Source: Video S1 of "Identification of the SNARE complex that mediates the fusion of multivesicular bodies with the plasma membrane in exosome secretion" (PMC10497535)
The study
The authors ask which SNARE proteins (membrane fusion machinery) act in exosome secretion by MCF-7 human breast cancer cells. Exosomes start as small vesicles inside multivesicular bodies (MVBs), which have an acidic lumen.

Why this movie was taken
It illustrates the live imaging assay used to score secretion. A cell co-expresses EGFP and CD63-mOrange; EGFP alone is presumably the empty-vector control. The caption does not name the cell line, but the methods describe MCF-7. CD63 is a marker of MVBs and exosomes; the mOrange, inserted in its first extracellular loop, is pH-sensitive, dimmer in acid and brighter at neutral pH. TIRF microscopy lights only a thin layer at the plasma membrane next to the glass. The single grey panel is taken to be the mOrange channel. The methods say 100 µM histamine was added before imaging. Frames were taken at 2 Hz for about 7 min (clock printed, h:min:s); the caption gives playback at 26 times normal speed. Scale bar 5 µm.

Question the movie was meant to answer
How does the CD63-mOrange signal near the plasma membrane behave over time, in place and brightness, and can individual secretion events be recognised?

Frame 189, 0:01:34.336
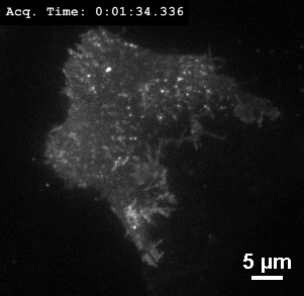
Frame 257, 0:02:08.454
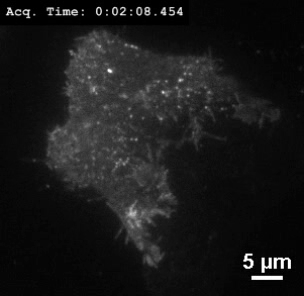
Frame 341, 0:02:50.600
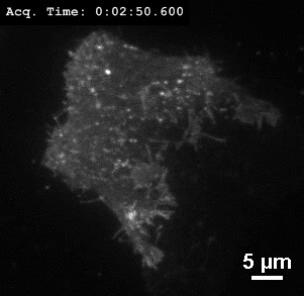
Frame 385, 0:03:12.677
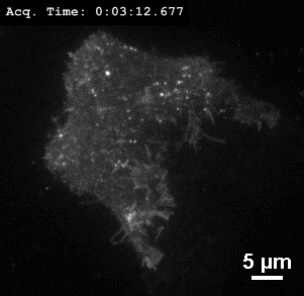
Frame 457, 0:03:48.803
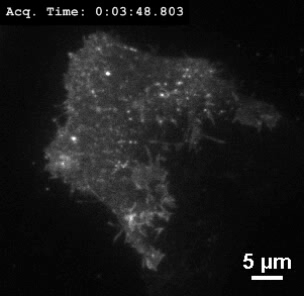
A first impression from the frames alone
One release site flares three times, and each flare behaves differently. The notes place three CD63 flares within about 0.2 µm of each other. The 1:15 flare stays compact and dims slowly. The 2:14 flare collapses into a halo over 2 µm wide. The 3:48 flare is the brightest, rivals the dominant compartment and has only a weak halo. A single compartment that empties a little each time should give weaker flares, so the large last one argues against simple repeated partial emptying. A docking site serving different compartments fits better. Because the mode changes at a fixed place, local membrane or adhesion alone probably does not decide whether CD63 spreads or stays. The cause is inference, and one compartment that refills or reacidifies between openings is not excluded.

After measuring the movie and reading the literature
Nearby CD63 spots flare repeatedly, in different ways
In one cancer cell, a patch about a third of a micrometre wide flared three clear times in four minutes, once spreading widely and twice staying mostly compact, but the flares did not start at one exact point and such repeats are no commoner than expected from where CD63 spots already lie nearby.

What cannot be tested comes first. There is one movie, one cell, one label and every second frame, so the number of compartments, the release of exosomes and the machinery are all inferred.

CD63-mOrange brightens when an acidic compartment meets neutral medium. The reader saw one place flare three times, differently each time, and favoured a docking site serving several compartments.

All three flares are real: an independent detector finds 3 of 3, with steady focus. The difference in spread holds in part. At 2:14 the net halo reaches 14.2, above every quiet window at the site (maximum 11.6); the other two, 6.7 and 6.5, barely pass the 95% level of 5.2. So one of three clearly spreads.

The position claim needs correction. The flares start 0.27-0.34 µm apart, not within 0.2. Injected synthetic flares are recovered within 0.06-0.08 µm, so the offsets are not measurement error. But the fitted light wanders up to 2.35 px, about 0.4 µm, within a single flare, so a single moving or large compartment is not excluded.

The brightness claim also weakens. The raw 3:48 peak sits on a standing spot of amplitude 90; added peaks are 81, 91 and 104, and most light is added at 2:14. This is poor evidence against one compartment reopening. A standing spot was clear before 2 of 3 flares. It nearly vanished at frames 321-345 and a stronger spot stood there before 3:48, which suits a newcomer but also reacidification and return.

Is the place special? In this cell 22 of 53 onsets belong to repeats, 13 pairs against 1.3 for uniform placement. Choosing neighbouring CD63 spots instead gives 9.4-12.5 pairs (p 0.16-0.47). One of the tests on single onsets gave p=0.046, uncorrected, and whole-cell spot choice leaves an excess. I read this as flares following where CD63 spots and active regions lie, in one cell.

I favour more than one compartment opening independently (about 45%), then one that reopens (30%), a special site (10%), neutral vesicles (12%) and artefact (3%).

The paper reports distinct flare classes, citing this movie, but its searched text has no repeats at one place. Its own example stays compact with a long tail, so compact flares need not be kiss-and-run. Fig. S1 could not be opened. Repeated exocytosis at one location with reacidification is known in neurons (PMC4217495). What is left as new is an example with CD63 in one tumour cell, cause open.

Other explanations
1) One compartment that recloses, refills or reacidifies and reopens while moving slightly (about 30%). For: within-flare wander matches the offsets; spot present before 2 of 3 flares; precedent in neurons (PMC4217495). Against: start offsets beyond measurement error; spot nearly absent between flares (although acid could dim it); wide spread at 2:14 followed by a large later flare. The amplitude argument against this rival is weak (81, 91, 104; most added light at 2:14).
2) A special docking site serving successive compartments, the reader's choice (about 10%). For: 13 repeat pairs versus 1.3 for uniform placement and 3.8 for 1-µm jitter. Against: placing events on neighbouring CD63 spots gives 9.4-12.5 pairs (p 0.16-0.47); sites with three or more are not in excess (p 0.41-0.62). One of the two local radii and contrasts gives p=0.046 for onsets in any repeat, uncorrected; whole-cell spot choice still leaves an excess (p 0.002-0.006), which reads as regional clustering.
3) Neutral vesicles entering the TIRF layer or moving in depth, for some flares (about 12%). For: a line-like structure lies beside the patch; the light wanders; the paper names this class. Against: onset within one kept frame, halo at 2:14, steady focus.
4) Imaging artefact (about 3%): steady focus and recovery of injected flares argue against it.

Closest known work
Nearest: PMC4217495 (opened). In neurons 12-19% of persistent receptor exocytosis events are followed by another at the same location, called a hot spot, tested against random placement; bafilomycin and dual-colour data support reacidifying, reopening vesicles. Same: repeats at one place, pH-sensitive TIRF. Differs: TfR, B2AR, GluR1 rather than CD63, and persistent events were not seen in heterologous cells. Left as new: only an example with CD63 in a tumour cell, one spread flare among three, cause unknown.
PMC439782 (opened): partial lysosome release; CD63-GFP may stay in puncta or not be delivered. Same: CD63 and varied fusion extent. Differs: no repeats at one site in passages read.
PMC6080937 (opened): CD63-pHluorin MVBs in breast carcinoma cells stay fused over 10 min. Differs: no repeated flares in passages read.
PMC5839777 (opened): CD63-pHluorin assay, histamine, SNAP23; no match for repeat or hotspot terms.
PMC7190671 (opened): CD63 reporter; no repeated-site result in passages read.
PMC3423385 (abstract only): GLUT4 fusion sites and microtubules.

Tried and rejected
Withdrawn from my first draft: a standing spot before all three flares (clear before only 2 of 3), and offsets as strong evidence for several compartments (within-flare wander is as large). Formal fit error (0.05 px) was replaced by injected-flare error (0.35-0.49 px at 95%). Uniform and jitter nulls suggested a special site but local spot-matched nulls mostly did not; those nulls keep persistent spots and come from one cell. The brightest raw flare as the largest release was rejected. Clipping as the cause of the 3:48 position was rejected (frame 461 unclipped). The 1:47 brightening was not counted because of defocus, and frames 207-229 were left out. A first detector run gave no output and was rewritten.

